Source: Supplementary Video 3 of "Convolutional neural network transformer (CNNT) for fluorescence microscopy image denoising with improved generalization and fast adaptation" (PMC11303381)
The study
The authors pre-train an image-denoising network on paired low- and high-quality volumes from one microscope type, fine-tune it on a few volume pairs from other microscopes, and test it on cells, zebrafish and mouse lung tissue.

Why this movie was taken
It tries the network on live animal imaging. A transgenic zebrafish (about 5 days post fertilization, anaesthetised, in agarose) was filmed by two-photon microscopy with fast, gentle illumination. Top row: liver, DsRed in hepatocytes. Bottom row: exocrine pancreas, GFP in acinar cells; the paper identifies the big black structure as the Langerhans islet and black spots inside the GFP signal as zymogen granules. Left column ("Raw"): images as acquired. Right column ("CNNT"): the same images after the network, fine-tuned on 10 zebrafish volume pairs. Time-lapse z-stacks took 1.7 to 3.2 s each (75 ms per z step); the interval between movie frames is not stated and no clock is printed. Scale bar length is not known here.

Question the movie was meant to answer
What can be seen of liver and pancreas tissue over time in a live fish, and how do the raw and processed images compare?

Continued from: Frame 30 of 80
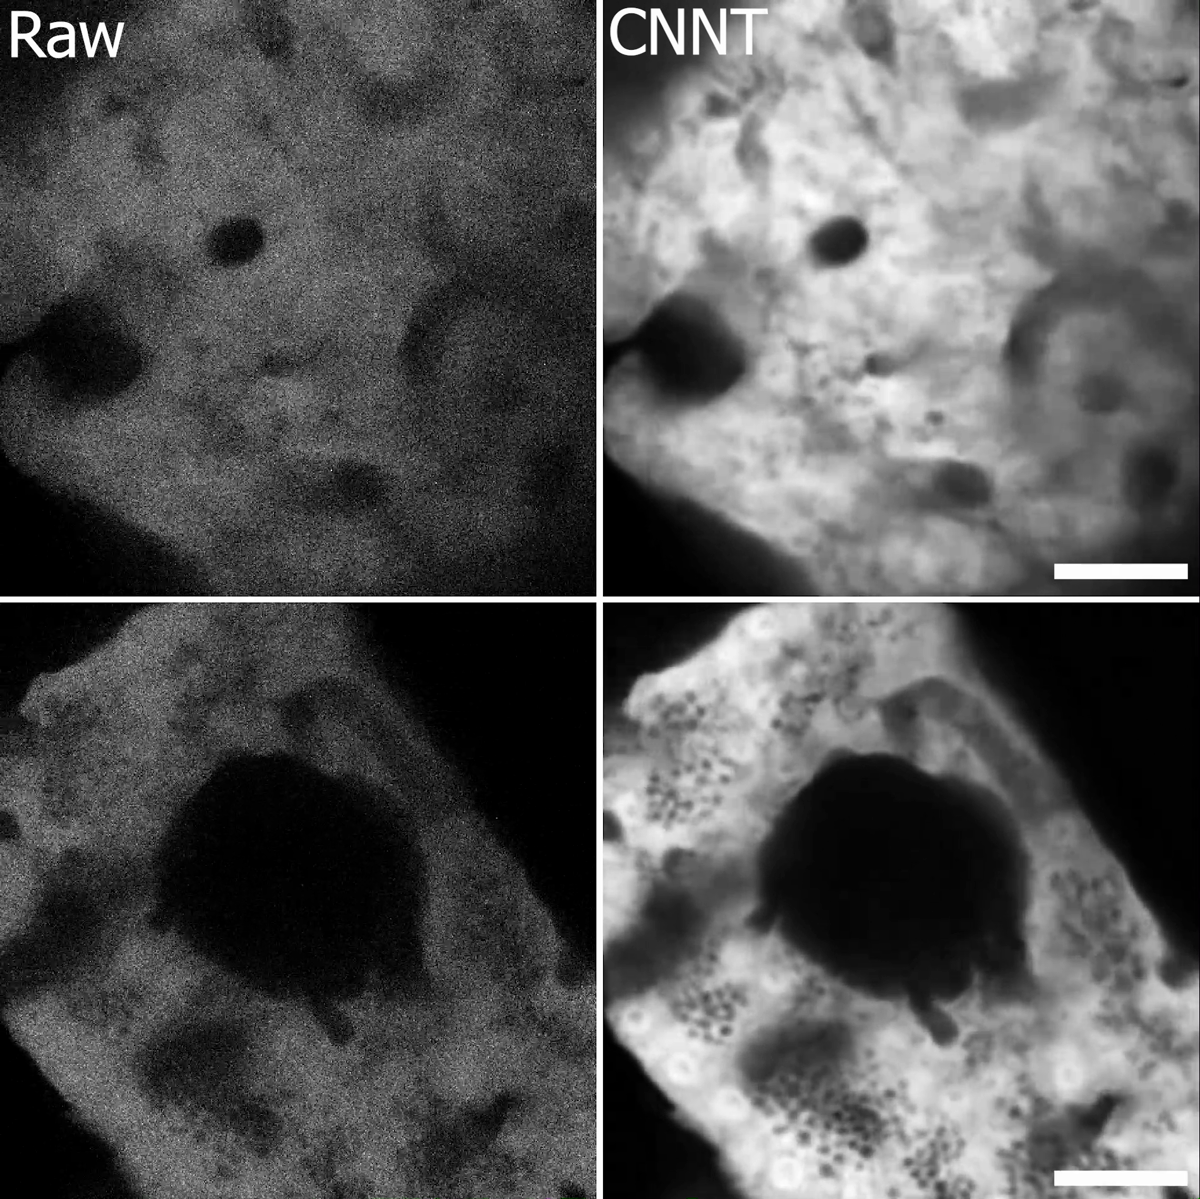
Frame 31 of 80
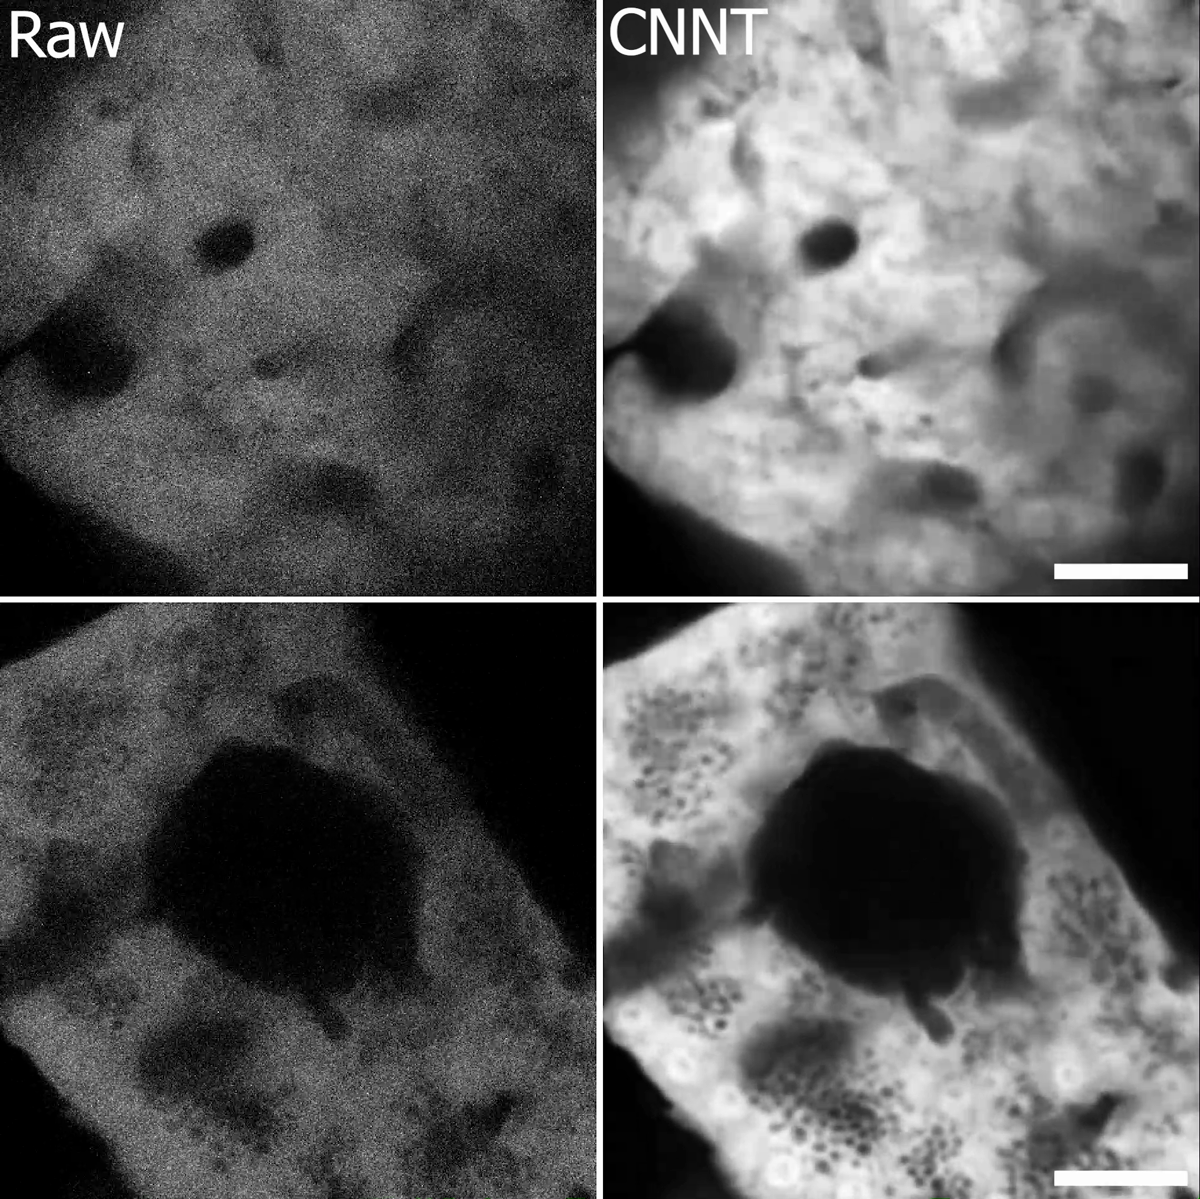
Both glands now show a different slice of tissue, probably because the movie jumps to another part of the recording rather than because the cells changed. In the liver, the oval space, the narrow slit and the deeper-looking gaps all step sideways together by a similar amount, while a group of fine dots among the hepatocytes changes. Vessel pulsing would not carry all of these along. At the same step the raw DsRed signal, which had been fading slowly, rises by about 7%. Hepatocytes could not make that much DsRed between two volumes, so the jump looks like a cut back to less bleached tissue.

In the pancreas, the acinar tissue's notched margin becomes straight and other zymogen granules appear in the cluster beside it. Acinar cells could not make and pack granules that fast. The islet's outline beside the notch steps outward, and granules on its other side shift less, which suggests a tilt or depth change as well as a sideways step.

The raw images confirm these shifts. A whole-animal movement could displace both glands, but it would not brighten the liver. Neither secretion nor vessel filling is shown.

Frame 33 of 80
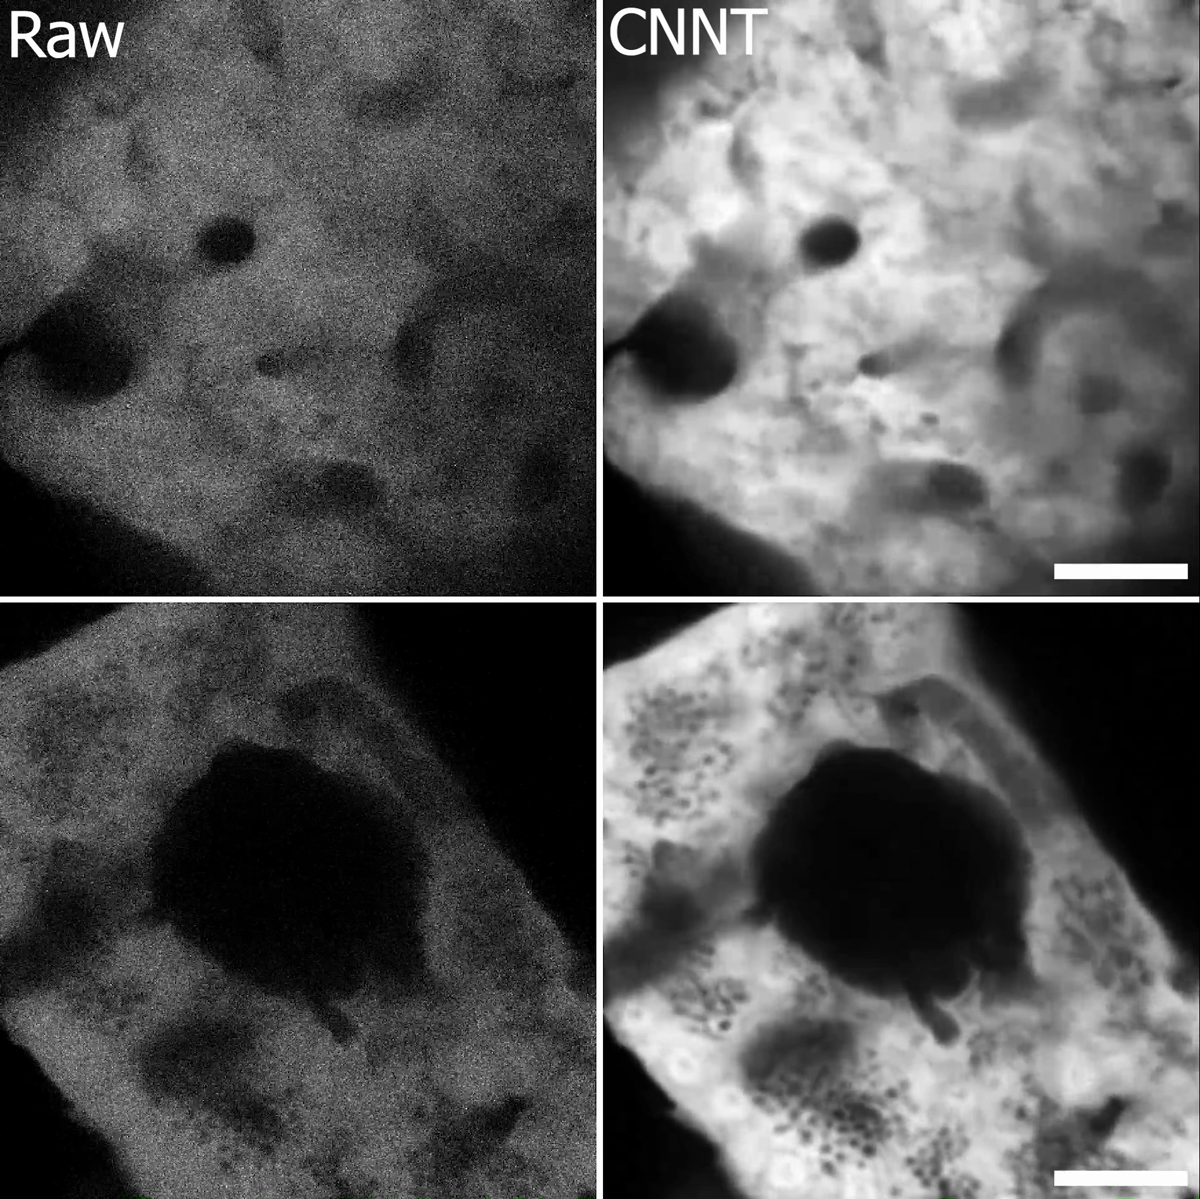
The pancreas is pushed toward its nearest margin, carrying the islet, its finger-like extension and the acinar cells together. The islet moves by nearly 2% of its width. Zymogen granule clusters beyond it go the same way, and the movement weakens only toward the part of the gland that was notched, so the tissue slides and stretches slightly rather than giving way just around the islet. The margin's outline follows unevenly, so a small depth change probably adds to the shift. The granules squeezed between islet and margin look blurrier but remain clustered, which fits movement or focus, not secretion. Heartbeat or gut movement could be pushing, but neither is visible.

In the liver, the oval space rounds up slightly, the space at the edge bulges along its upper wall, the deeper gap shifts and the liver margin draws inward. This resembles the earlier recurring excursion, and raw images confirm it.

Nothing changes at first because the movie holds one volume for two frames. Such holds recur at regular intervals in both glands, so the pauses need not be physiological.

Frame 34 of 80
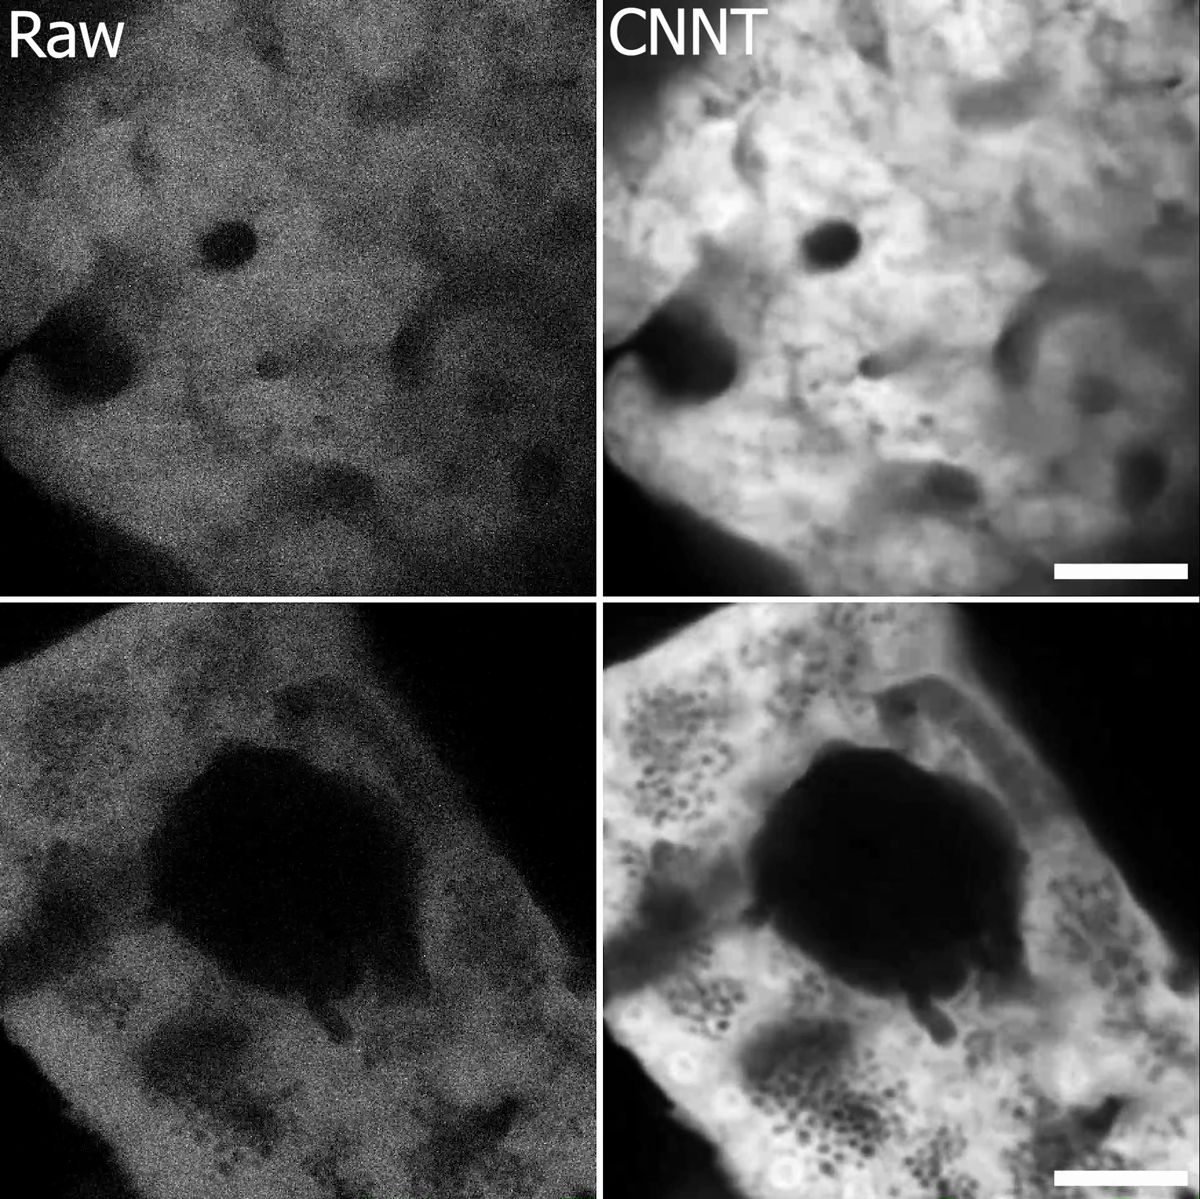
The liver and pancreas both relax part of the way back from their last displacement, so this looks like tissue recoiling from a passing push rather than cells changing state. The islet and its finger-like extension move away from the nearest pancreatic margin by about 1% of the islet's width, in the raw images too. The acinar tissue on both sides comes back with them, less so toward the formerly notched margin. The zymogen granules between islet and margin become a little clearer but stay clustered, so the earlier blur was probably motion or focus, with no sign of secretion.

In the liver, the space at the edge loses some of its upper bulge and the liver margin moves back out, while the oval space stays fairly round. Fine dots among the hepatocytes sharpen slightly, and the deeper gap shifts the opposite way from the oval. Such unequal movement fits local flexing or oblique structures cut at a new depth. Heartbeat or gut movement could drive it, and vessel pulsation may still contribute.

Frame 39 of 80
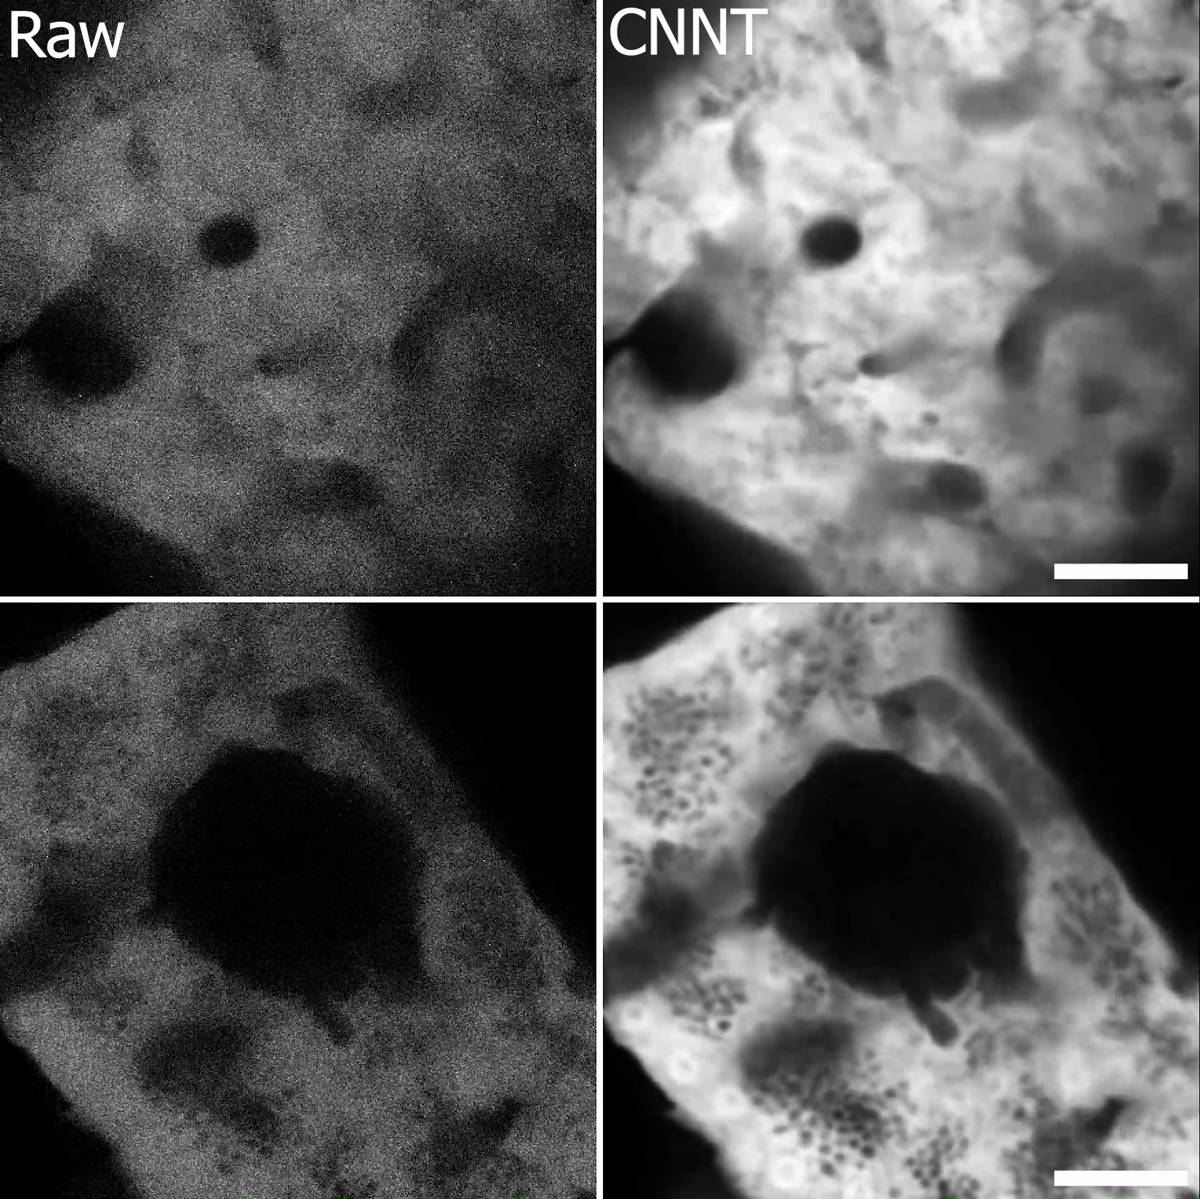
The pancreas goes through a full swing and the liver another excursion. The islet, its extension and the surrounding acinar tissue first move away from the nearest margin by about 1.5% of the islet's width, then swing back toward it over the last volumes, ending close to where they began. The raw images show the same course. Granule clusters on the islet's other side travel with it, so the gland moves broadly. The zymogen granules between islet and margin sharpen while the gland is drawn back and blur as it returns, without leaving their cluster; secretion would not reverse like that.

In the liver, the oval space ends a little rounder, the space at the liver's edge bulges again along its upper wall and the margin below it draws inward, in the raw images too. The same combination accompanied earlier excursions, so the tissue is returning to a position it has visited before rather than its vessels progressively filling. The two glands follow different courses: the pancreas takes several volumes to complete its swing, whereas the liver reverses faster. That favours separate phases of motion, perhaps because the glands were filmed separately, over one shared push.

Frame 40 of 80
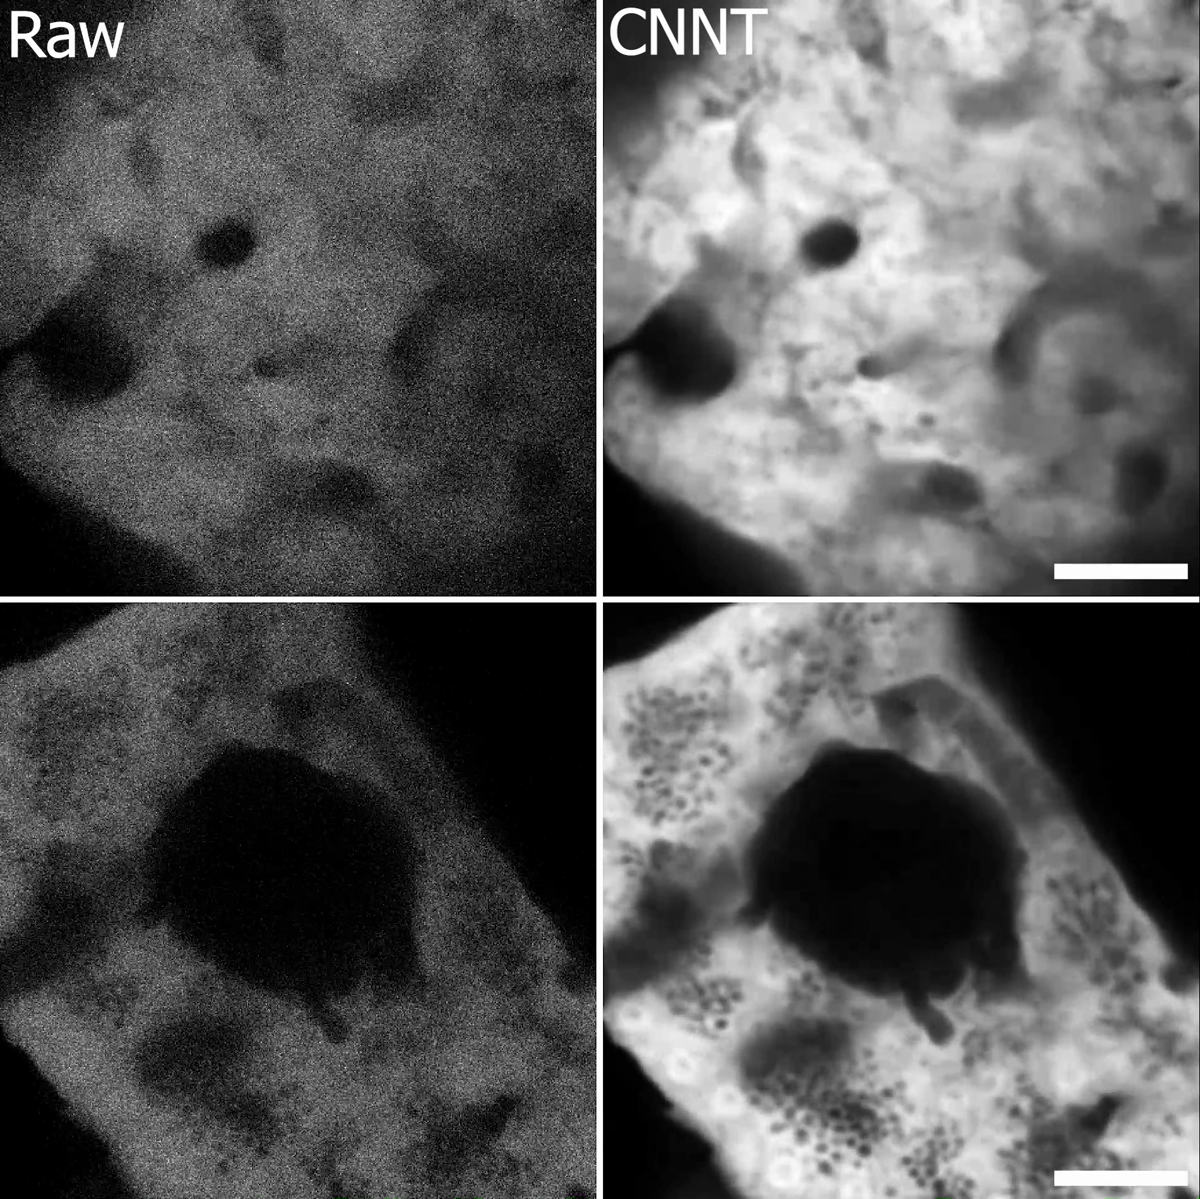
The liver recoils from the last excursion within a single frame: the oval space shrinks slightly and tilts again, and the space at the liver's edge loses about a tenth of its section. The deeper gap shifts toward that edge, and the liver margin that had drawn inward moves back out. Because solid parenchyma and margin move along with the spaces, tissue flexing or a small depth change explains this better than vessel walls relaxing alone, though pulsation could still contribute.

The islet and its finger-like extension move away from the nearest pancreatic margin by about 1% of the islet's width, as in the earlier recoil. Zymogen granules between islet and margin and beyond the islet move the same way, while tissue near the gland's other margin moves least. So the gland swings back broadly, with no visible secretion. Both glands move by similar amounts in the raw images and after CNNT, so the network neither adds nor hides this motion. Heartbeat or gut movement remains a plausible driver, but neither is visible, and the matching timing cannot prove a shared push.

